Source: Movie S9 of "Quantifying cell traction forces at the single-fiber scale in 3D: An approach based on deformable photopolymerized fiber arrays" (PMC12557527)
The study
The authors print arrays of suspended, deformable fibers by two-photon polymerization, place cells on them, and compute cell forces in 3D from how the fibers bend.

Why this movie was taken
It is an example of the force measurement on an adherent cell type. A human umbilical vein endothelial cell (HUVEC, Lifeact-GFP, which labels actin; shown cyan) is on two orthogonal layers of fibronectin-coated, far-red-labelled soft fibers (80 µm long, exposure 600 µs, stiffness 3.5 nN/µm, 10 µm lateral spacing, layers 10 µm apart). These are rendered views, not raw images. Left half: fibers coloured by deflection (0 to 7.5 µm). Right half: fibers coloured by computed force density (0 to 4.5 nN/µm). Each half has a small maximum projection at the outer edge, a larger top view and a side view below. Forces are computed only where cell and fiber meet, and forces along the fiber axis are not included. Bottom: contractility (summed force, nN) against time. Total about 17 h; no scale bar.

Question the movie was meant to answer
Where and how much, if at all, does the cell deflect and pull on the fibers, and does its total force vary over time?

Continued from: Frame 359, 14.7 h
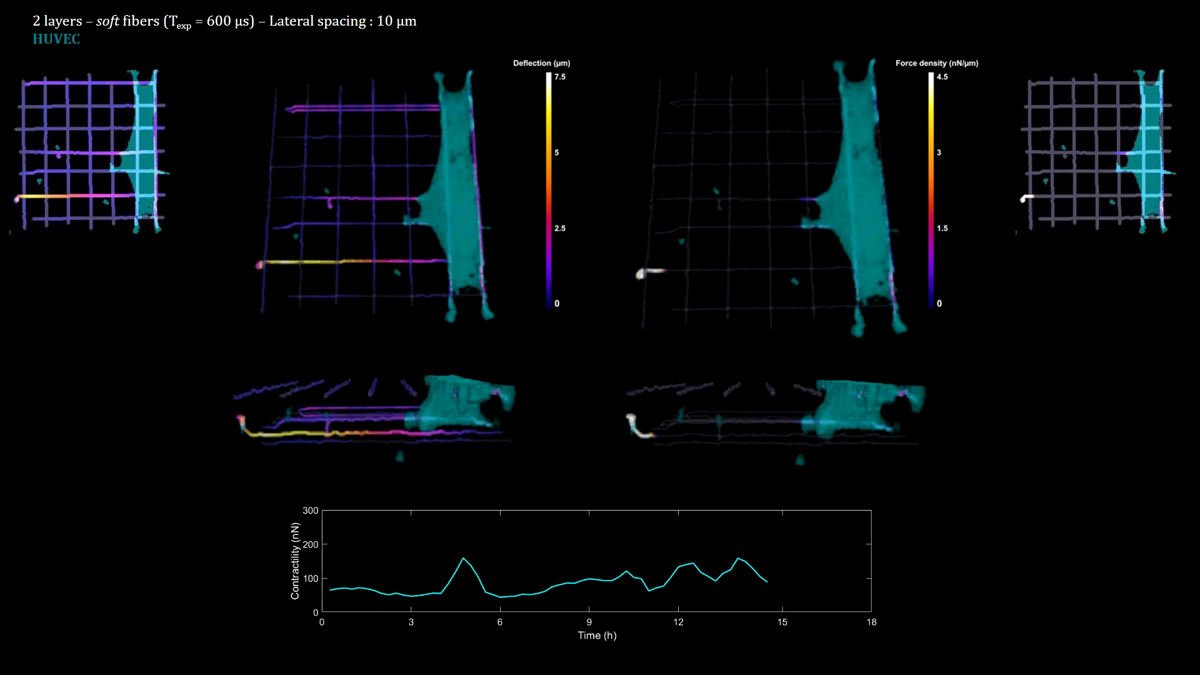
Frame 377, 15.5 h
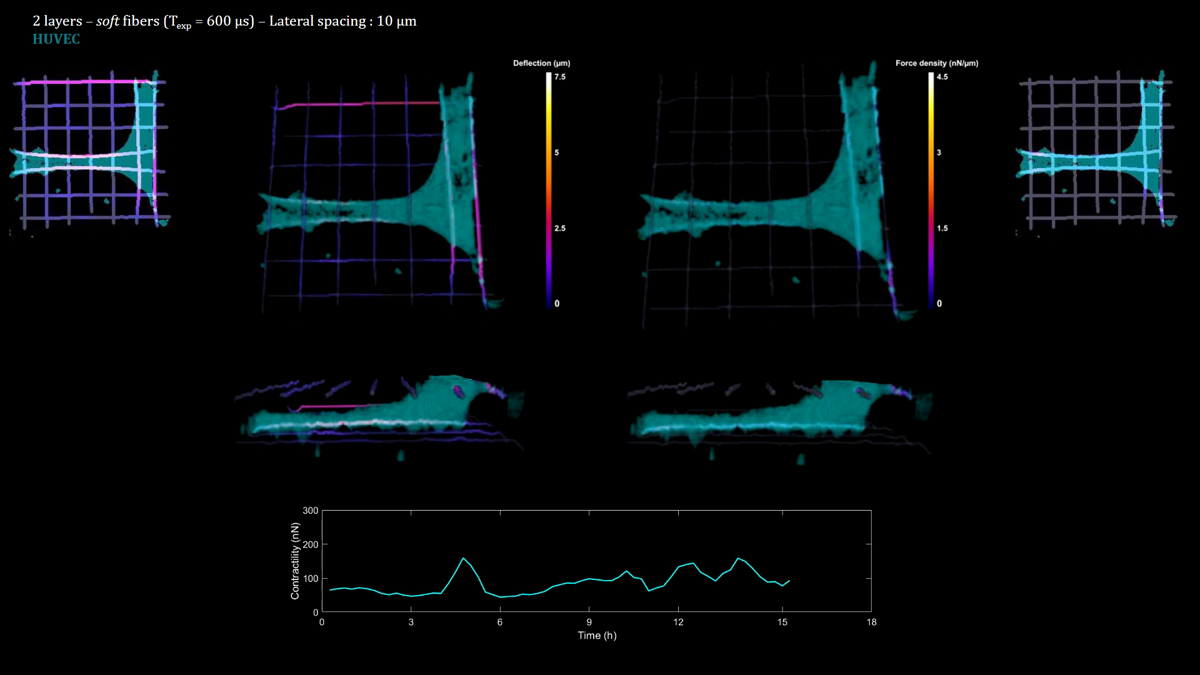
The endothelial cell rebuilds the lower-layer arm it had just lost, using the stub as a foothold, and gives up one end of its upper bridge. By 15.0 h one prong has advanced roughly 20 µm along its lower fiber as a knobbly process. By 15.2 h it reaches the fiber's end, while the other prong follows more patchily with actin strands crossing the gap. By 15.5 h a nearly continuous, fork-tipped sheet joins both fibers, suggesting that each prong follows its own fibronectin line before the web fills in.

The upper edge first leaves the second fiber, then withdraws along the outermost, leaving small actin remnants. The recovered material probably supplies the arm.

Contractility dips from about 90 to just under 80 nN, then recovers to just over 90 nN. The arm gently pinches the lower pair together and at 15.5 h the bared upper fibers are bent by about 2–3 µm, but regaining the T-shape has not yet brought a burst. Geometry alone is thus insufficient; the new grip may need to mature. The very large deflection shown along the whole second fiber at 15.0 h comes with almost no sideways bend and no rise in the total, so it is probably another tracking error.

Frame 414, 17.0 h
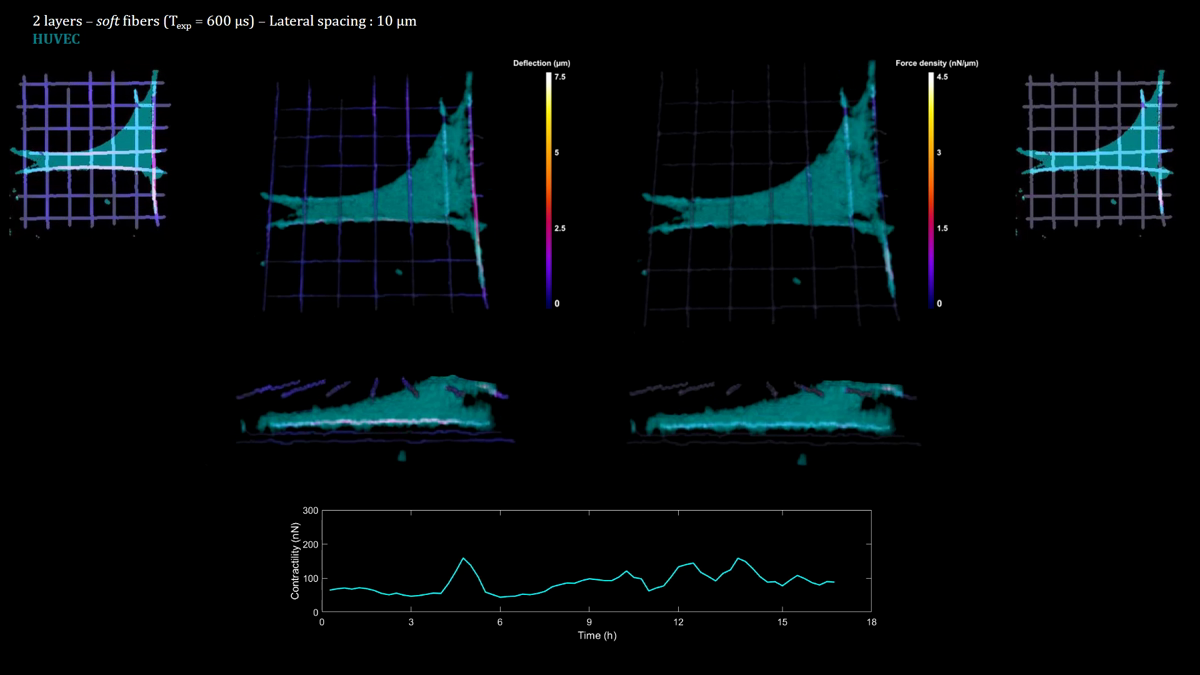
The endothelial cell keeps its three-way anchorage but remodels it without a fourth burst. By 15.7 h the lower arm has become a continuous band, while a thin process reaches back along the second upper fiber toward the vacated end. That process has nearly reached the end by 16.0 h but is gone by 16.2 h, and another grows along the outermost fiber by 16.8 h. The cell is probably testing fibronectin lines and keeping few.

Meanwhile the cell extends past the outermost fiber along the lower pair, and its sheet fills the angle between arm and upper bridge. One lower fiber bows toward this sheet, fitting tension across it. The opposite tip of the lower arm forks as the web retreats between its prongs.

Contractility peaks near 110 nN, dips to about 80 nN and ends near 90 nN, so T-shaped anchorage is again insufficient for a burst. Over the movie the cell pulls with about 45–160 nN, varying with grip and probably myosin tension.

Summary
The endothelial cell works as a contractile sheet slung between a few fibronectin lines. Integrin adhesions presumably pass actomyosin tension to the fibers, which bend until their elasticity balances the pull. At 0 h the cell bridges two parallel upper fibers, and it then carries about 50–70 nN. At 3.7 h it bunches at one end and its body first touches the lower layer; as an arm spreads there from 4.0 h, force climbs to about 160 nN by 4.5 h. It loses that anchor by 5.0 h and falls to about 45 nN near 6 h. It then shuttles along the upper fibers, returns to the lower layer at about 8.5 h, lies along one lower fiber at 9.3 h and rebuilds an upper bridge by 10.5 h. A T-shaped grip on both layers accompanies bursts of about 145 nN near 12.2 h and 160 nN at 13.7 h. The arm is lost at 14.7 h, regrown by 15.5 h and kept to the end, at about 90 nN. Throughout, arms follow fibers, webs fill between them and weak grips are withdrawn.

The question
Yes, the cell deflects and pulls on the fibers. Gripped fibers bend by about 2–7 µm or more, usually toward the cell body (at 0–0.3 h the inner fiber instead bows away from its partner), while distant fibers mostly stay straight. Force density is mostly below 1.5 nN/µm but reaches about 4 nN/µm at short, shrinking contacts (4.8, 7.7 and 10.2 h). Total force varies between about 45 and 160 nN, as the complete trace at 17.0 h shows; the frames at 5.0, 9.3 and 12.0 h show the changing grip. The movie answers where and whether clearly, but how much only partly: axial pull is uncounted, this is one cell, and several displayed values after about 11 h look like tracking errors (upper fibers shifted evenly without sideways bend, and an isolated force beside debris), whose share of the total cannot be judged here.

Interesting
1. Contractility falls before the lower arm is fully lost (4.8–5.0, 10.2–10.5 and 14.2–14.7 h), although at 4.8 and 10.2 h its hold is already shrinking. Tension may ease, or adhesions slip, before final release. Moderately sure of the order, unsure of the cause. Test: image paxillin and a myosin reporter together at shorter intervals.

2. All three largest bursts occur with crosswise two-layer anchorage, yet first contact at 3.7 h and similar grips at 9.0 and 15.5–17.0 h bring none. Geometry may permit bursts while myosin activity or adhesion maturity triggers them; countability also contributes. Low to moderate confidence. Test: compare one- and two-layer arrays across many cells, add axial force measurement, and pulse RhoA optogenetically.

3. Growth of one arm often accompanies loss of another, and sheet holes open during the later bursts and close afterwards. Arms may compete for shared membrane and tension. Confident in the pattern, unsure of the mechanism. Test: laser-cut one arm and follow the others with a membrane-tension probe.

